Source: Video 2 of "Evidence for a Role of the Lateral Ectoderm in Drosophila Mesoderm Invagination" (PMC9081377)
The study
The authors use lasers, live imaging and computer modelling in early Drosophila embryos to ask whether the ectoderm beside the mesoderm contributes mechanically to ventral furrow formation at gastrulation.

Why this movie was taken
To probe mechanical stress in the lateral ectoderm by the tissue's response to laser treatment. Embryos express E-cadherin-GFP (cell outlines). Two embryos are shown: left, treated 0-5 min into gastrulation; right, 5-10 min. Labels mark the lateral side (left of each panel) and ventral side (right). A 920 nm femtosecond laser scanned a block of about 5 × 9 cells (about 33 × 53 µm), 9-27 µm deep, for about 3 s, tuned to avoid obvious membrane damage. "Pre" is before treatment, "Post" after. The main view is one plane about 17 µm deep, filmed at about 0.93 frames per second. In "Post", green is the current frame and magenta is time zero. The inset marked "Pre" is a cross-section. The clock appears to be min:s. The file opens with a title card.

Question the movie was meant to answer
How, if at all, do the treated region and surrounding cells move after laser treatment, and does this depend on stage?

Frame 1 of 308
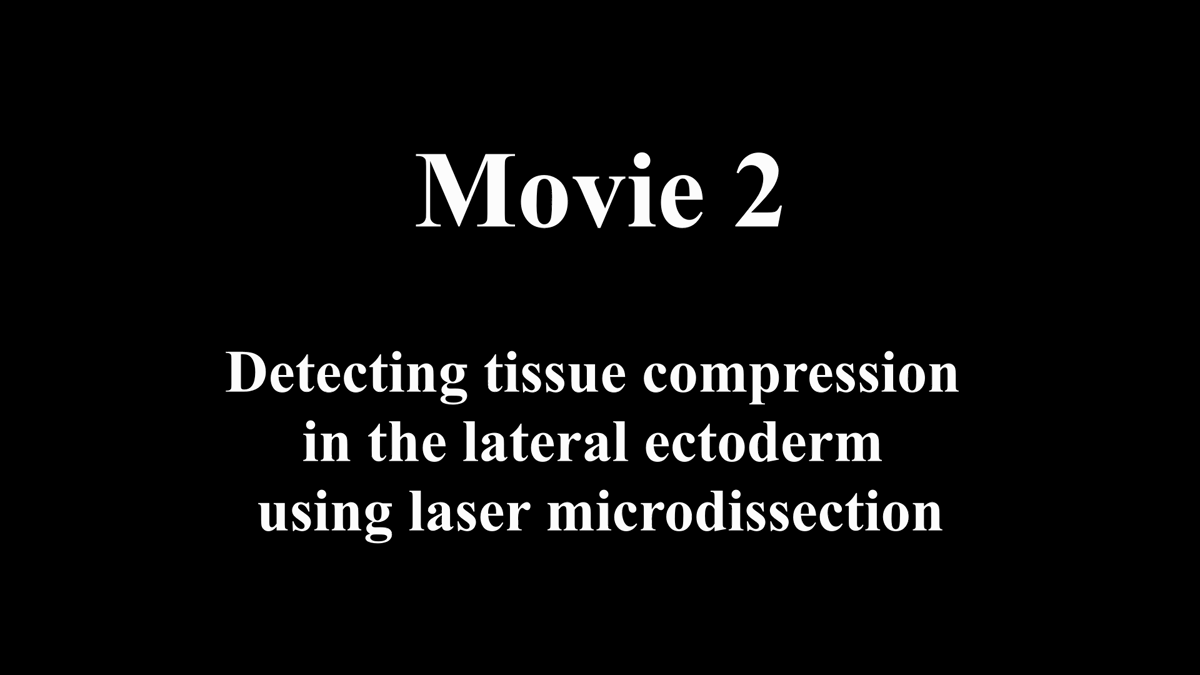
The gastrulating Drosophila embryo is a single sheet of tall, newly formed epithelial cells around a yolk core, joined near their apices by E-cadherin junctions. From other work, ventral mesoderm cells accumulate apical actomyosin, constrict and lengthen, then shorten as the furrow folds inward. The lateral ectoderm beside them does not constrict this way and moves toward the ventral midline. It could simply be dragged there, resisting under tension, or it could push and help drive folding.

The experiment tests this by weakening a block of lateral ectoderm, probably by disrupting its cytoskeleton beneath largely intact membranes, and following E-cadherin-GFP outlines. If the tissue carries tension, neighbouring cells should recoil away from the block; if it is compressed, they should move in and the block should shrink. Little early movement would suggest low stress, though a strongly damped tissue would also respond slowly. Active wound contraction could mimic compression, but it usually takes tens of seconds or longer to build, so the first seconds matter most.

No embryo is visible yet: the title card names the authors' reading, "tissue compression", which the coming frames must support. Neither embryo's stage nor its stress can be judged from this frame.

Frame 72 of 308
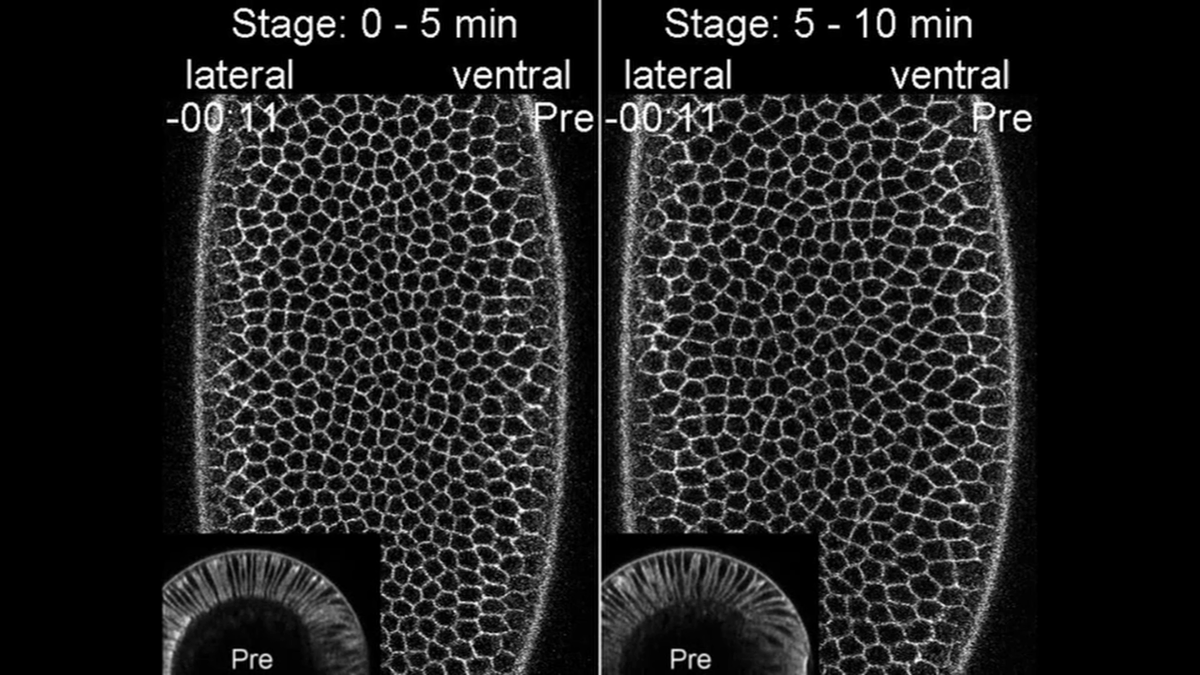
Both embryos now show lateral ectoderm in its undisturbed state, 11 s before treatment. The cells form a closed sheet of polygons with no gaps, and the cross-sections show them as tall, narrow columns standing around the dark yolk. At about 17 µm deep, the E-cadherin-GFP outlines mark mostly lateral membranes well below the apical junctions, so this plane reports how the columns' shafts pack together. The larger, stretched-looking profiles near the flanks probably come partly from the curved sheet being cut obliquely there.

Neither sheet shows a local patch of constricted cells or a fold in this view, as expected for ectoderm beside the mesoderm. The older embryo's central cells look slightly wider, but with one embryo per stage, that could be natural variation or cutting depth.

These shapes cannot reveal stress: columns squeezed by their neighbours and columns at rest can look alike. They provide the reference for any movement after the laser.

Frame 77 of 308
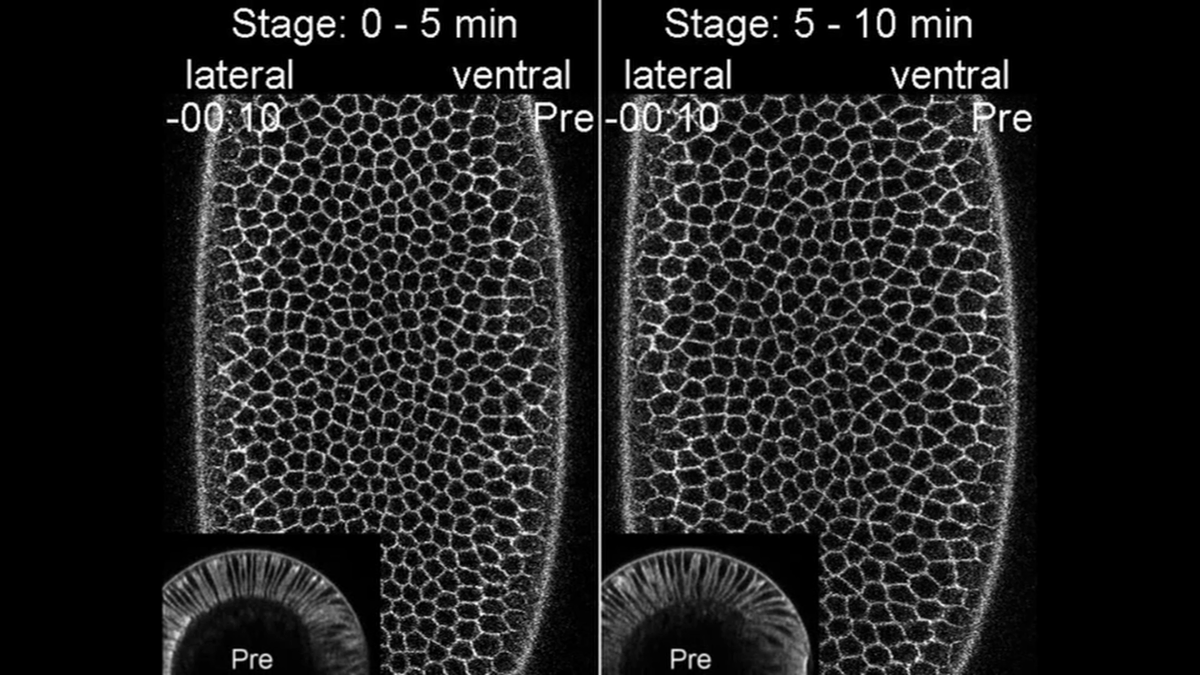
Neither sheet visibly moves toward or away from any region during this second, about 10 s before time zero. The columns stay closed and polygonal, without a converging or spreading block. Slight differences in the outlines are scattered across the field and could come from small changes in the focal plane or noise, so I would not read them as cell behaviour.

That quiet is expected even if the ectoderm is loaded. In other work, lateral cells stay almost stationary while the furrow first forms and shift ventrally as a cohort only from about 6 min (PMC4846315). Even micrometres per minute would be too little to see in one second in cells 5-6 µm wide. Stress in a nearly balanced tissue produces little motion: pushing or pulling on each cell is cancelled by its neighbours. This interval therefore cannot distinguish compression from tension or rest, but it sets the background against which an abrupt, localized movement after treatment should stand out.

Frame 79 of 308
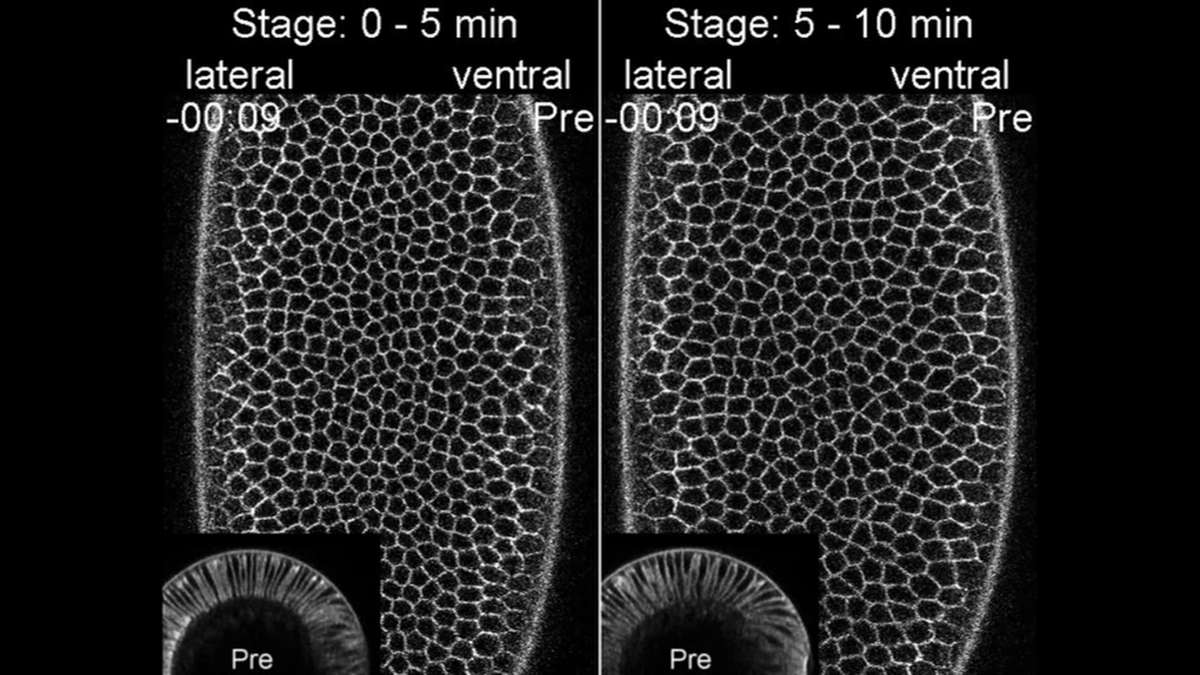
Neither ectoderm visibly rearranges over this further second: the same columns keep their neighbours, and no group of cells narrows, spreads or shifts together in either embryo. Small wobbles in the E-cadherin-GFP outlines do not add up to a direction, so they give no evidence of a contraction pulse or of drift toward the ventral midline.

The lack of neighbour exchange fits a sheet whose adhesive contacts hold on this timescale. From other work, junction remodelling in this epithelium takes minutes, so a coherent displacement within seconds of treatment would more likely be passive release of stored stress than ordinary cell rearrangement. The sign of that stress is still hidden.

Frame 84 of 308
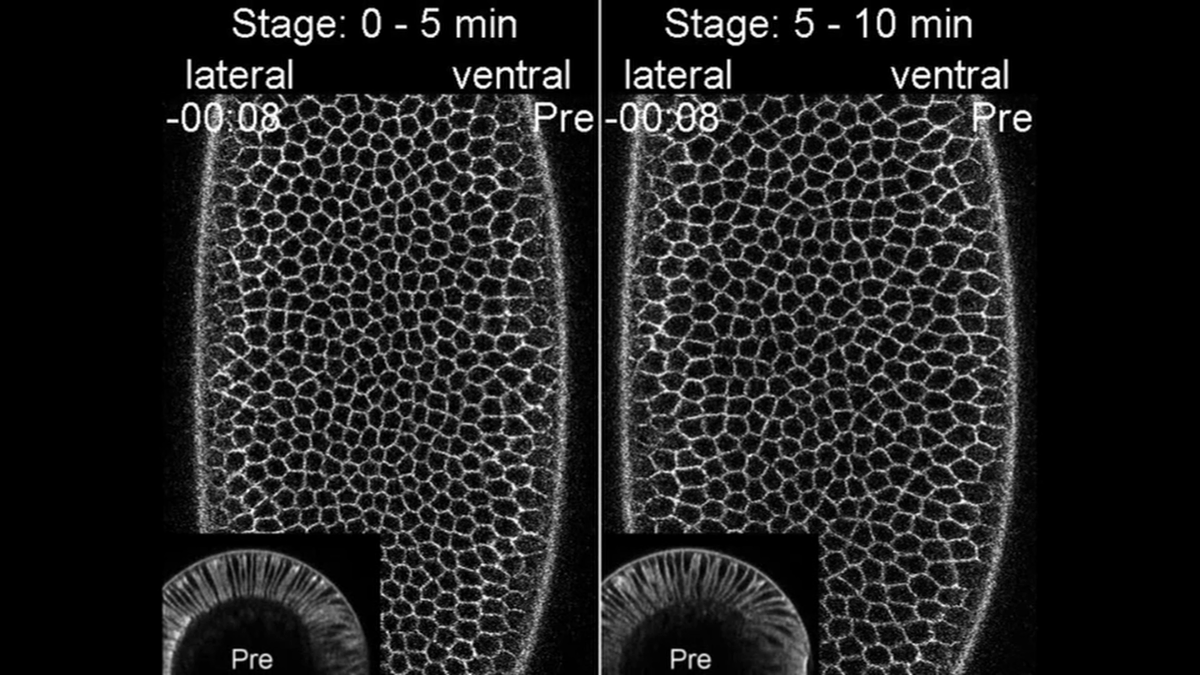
Neither sheet visibly changed course over this second. Both ectoderms keep their closed packing, and recognisable groups of columns, such as the brightly outlined cells toward the ventral flank of the younger embryo, stay in place. The small changes in how individual profiles are cut have no shared direction and differ between neighbours, so they do not show a contracting or expanding block.

With the clock now at 8 s before time zero, several seconds of baseline contain no build-up of a steady ventral drift large enough to see. Any slow gastrulation movement at this depth is therefore well below a cell width on this timescale, making it unlikely to mimic a fast response to the laser. Stillness alone still cannot say whether the columns are squeezed, stretched or relaxed, or whether the two stages differ.

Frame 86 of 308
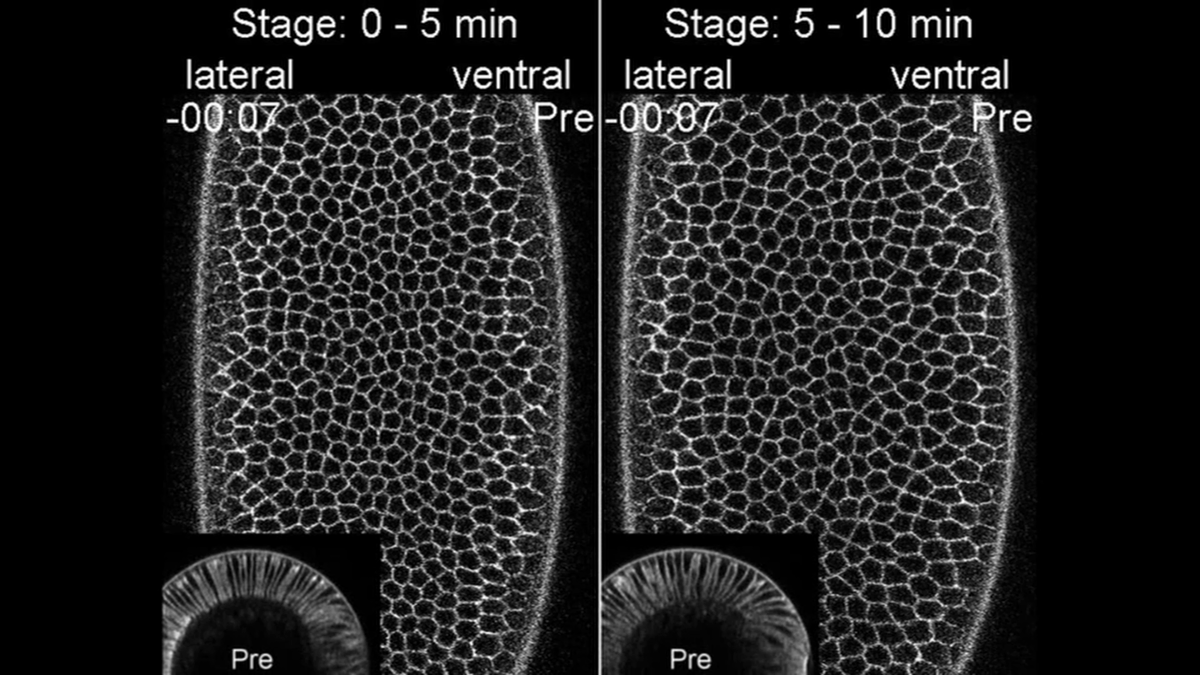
Neither ectoderm visibly changes its mechanical behaviour by 7 s before treatment. The columns keep their closed packing, and no block of cells narrows, widens or moves as a unit toward the ventral midline. In the younger embryo the outlines repeat least well among the lateral flank cells, and they do so no worse now than in earlier seconds. There the curved sheet is cut obliquely, so a dim, slanting contact or a slight change in depth would alter the cell profiles and E-cadherin-GFP brightness without the cells changing shape.

That difference should therefore not be taken as an early sign that the younger tissue is more active or more heavily loaded. The continued quiet suggests that the forces on these columns stay close to balance over seconds, whatever their sign. Only the disturbance to come can reveal whether the balance holds back a push, a pull or very little.

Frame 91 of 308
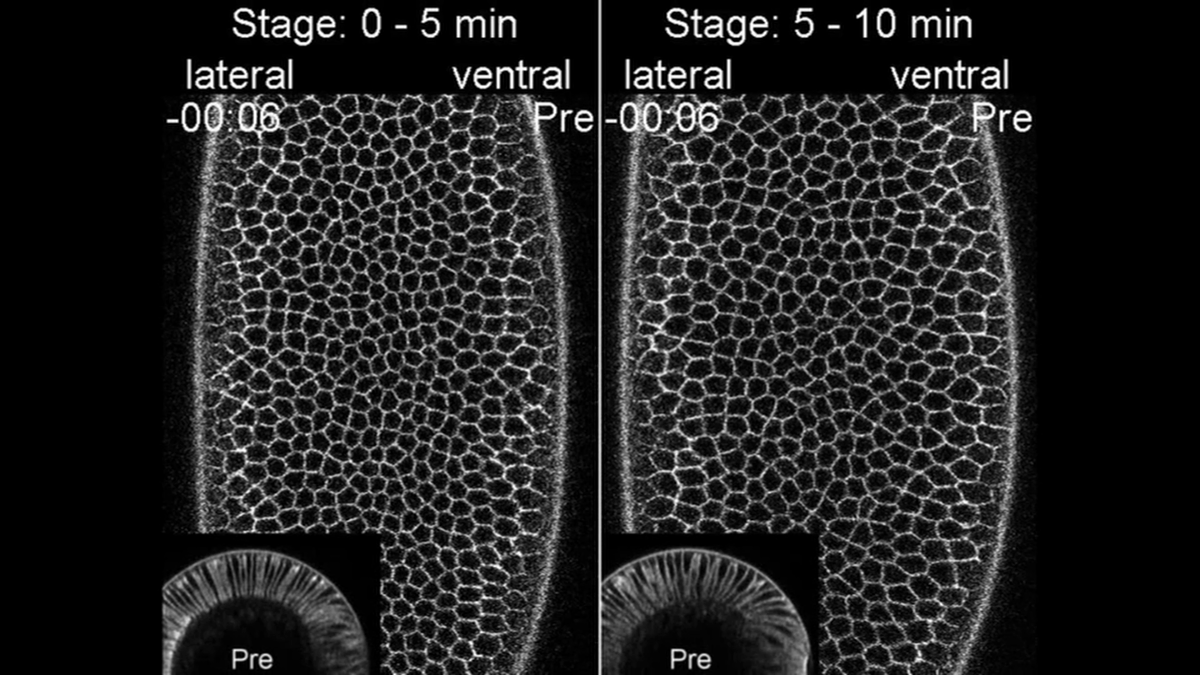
Both ectoderms remain near mechanical balance at 6 s before treatment: columns in the central sheet keep their neighbours and packing, and no block converges, spreads or drifts steadily toward the ventral side.

The outlines still repeat least well at the lateral flank of the younger embryo, where the sheet slopes away, while the flanks of the older embryo are as steady as its centre. The scatter has not grown since the earlier seconds, and the cells there do not move in a shared direction. A level that stays constant and is tied to the sloping margin fits noise in obliquely cut contacts better than contractility that comes and goes. The marginal cells are therefore a poor place to judge small displacements. The more squarely cut central columns should give a cleaner reading of any response to the laser, while the sign of the stored stress, if any, remains unknown.

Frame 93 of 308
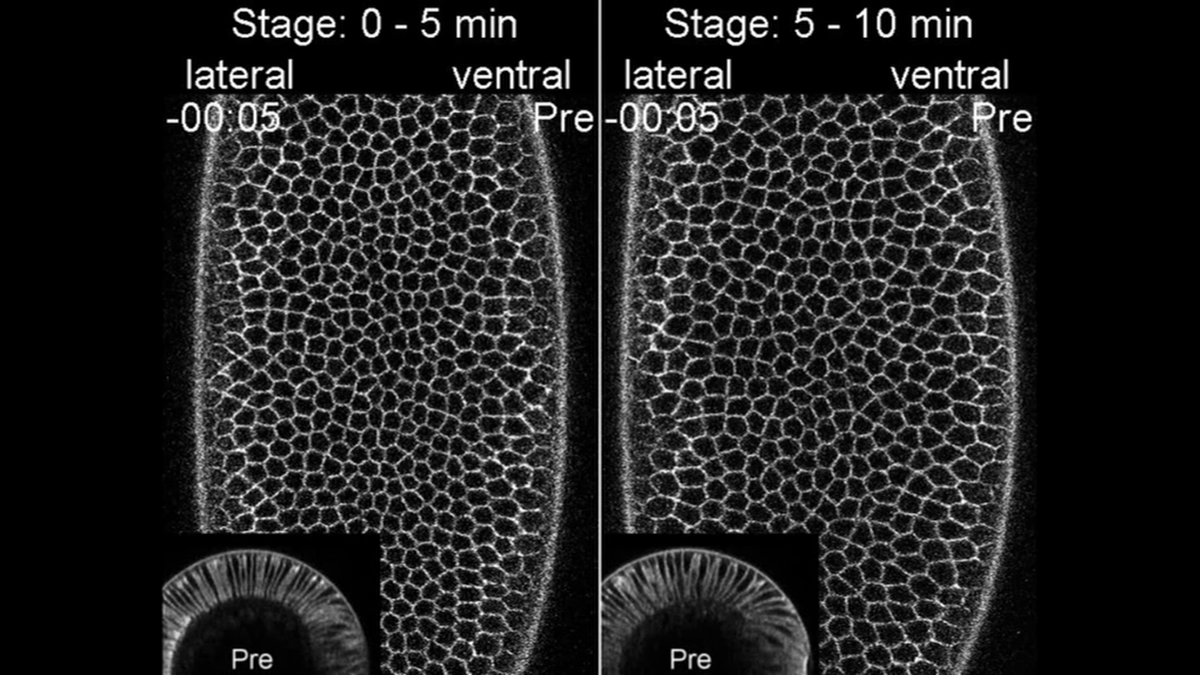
Neither ectoderm visibly leaves its near-balanced state by 5 s before treatment. The central columns remain a closed sheet with the same general packing, and no block narrows, spreads or moves steadily toward the ventral side. In the younger embryo the E-cadherin-GFP outlines again differ slightly, including among central columns, but these differences amount to a single step between successive images and have no sustained direction, so they do not show a contraction pulse.

This small variation also qualifies my earlier confidence in the central cells: they are cut more squarely than those at the flanks, but they are not free of flicker. A convincing response to the laser will therefore have to be coherent across many neighbouring cells, point consistently toward or away from the treated block, and persist over several images. Nothing so far separates the two stages mechanically.

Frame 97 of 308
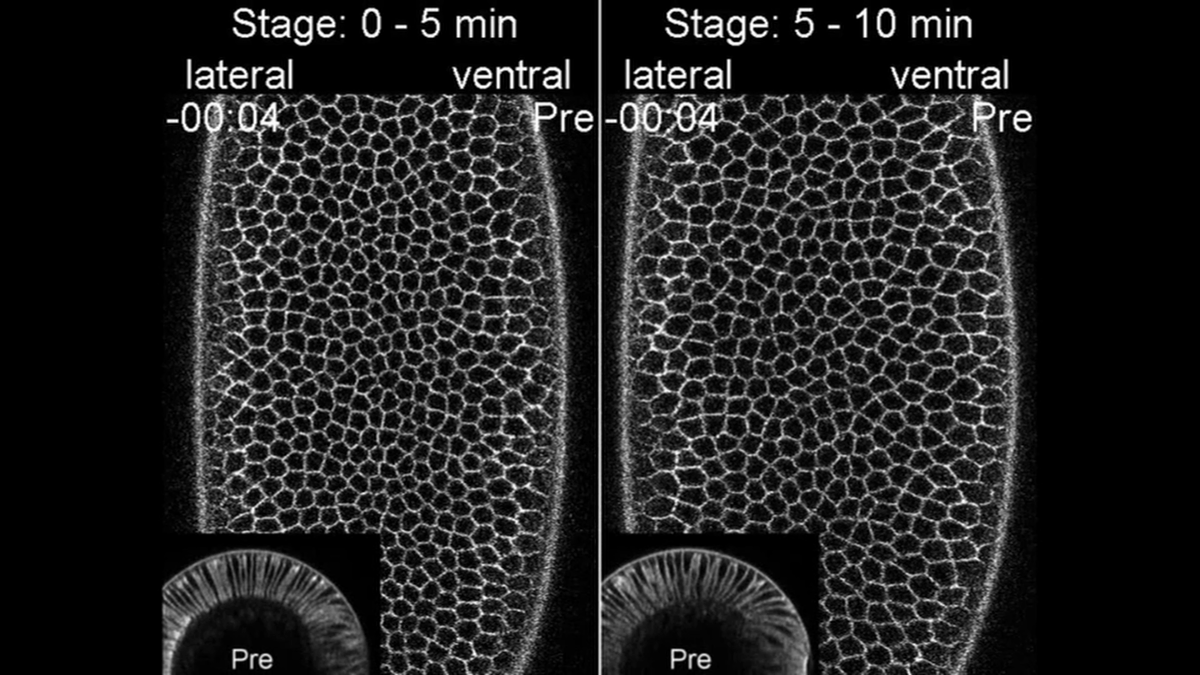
Neither ectoderm visibly changes its mechanical state by 4 s before treatment. In both embryos the same columns keep the same neighbours, and the slight shifts in E-cadherin-GFP outlines, again easiest to find in the younger sheet, differ in direction from cell to cell, so no block is contracting, spreading or drifting ventrally.

The level being watched matters for what comes next. This plane lies near the middle of the depth the laser will scan, so it samples the column shafts that will be weakened. Apical myosin and adherens junctions dominate tension at the cell surface, but deeper down, load would probably be carried by the lateral cortex, the cytoskeleton and the resistance of the enclosed cytoplasm to squeezing. A response here would therefore report stress at mid-depth, and need not match the stress in the apical network. Nothing yet reveals its sign or separates the stages.

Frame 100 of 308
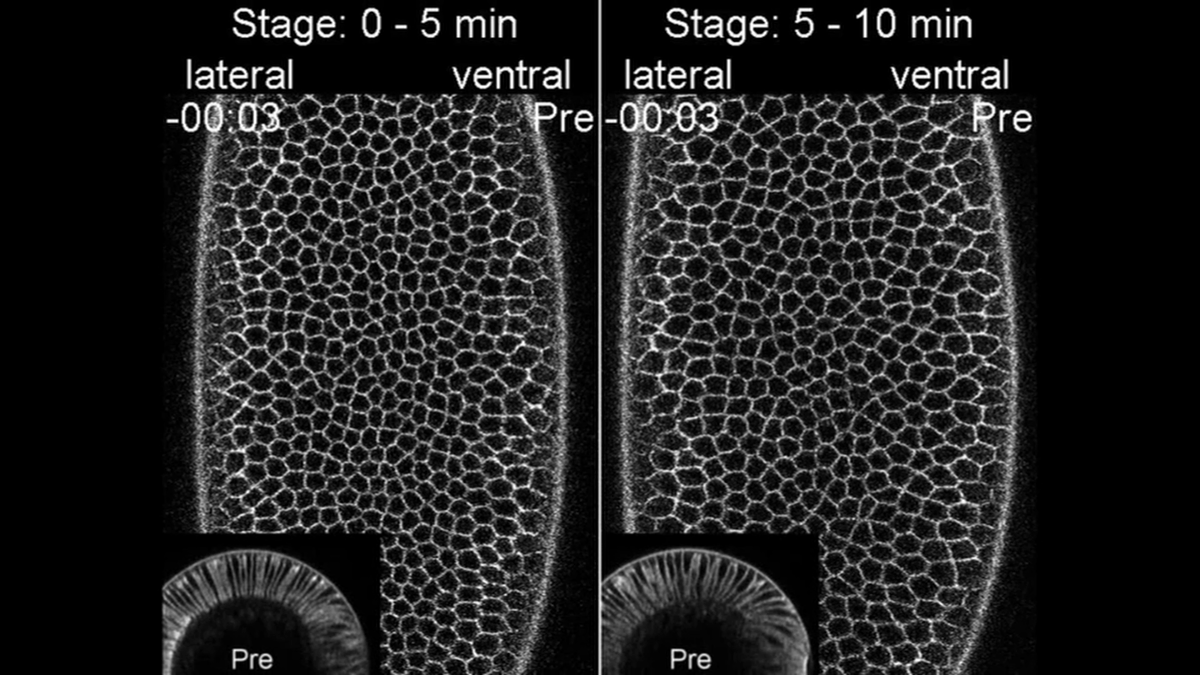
Neither ectoderm visibly departs from its near-balanced state by 3 s before time zero. In both embryos the central columns keep their neighbours, and no block narrows, spreads or moves ventrally. In the younger embryo, some profiles at the ventral margin look rounder or more complete, but the cells just inside them do not shift to match. A slightly different cutting depth through the curved sheet explains this better than a push or pull, which should displace neighbours together.

One timing point affects how the response is read. The laser scan lasts about 3 s, so if time zero marks its end, this could be nearly the last view of untouched tissue, and some stress could be released before the first "Post" image. Displacement measured from time zero might then underestimate the full response. The sign of the stress, and any difference between stages, is still untested.

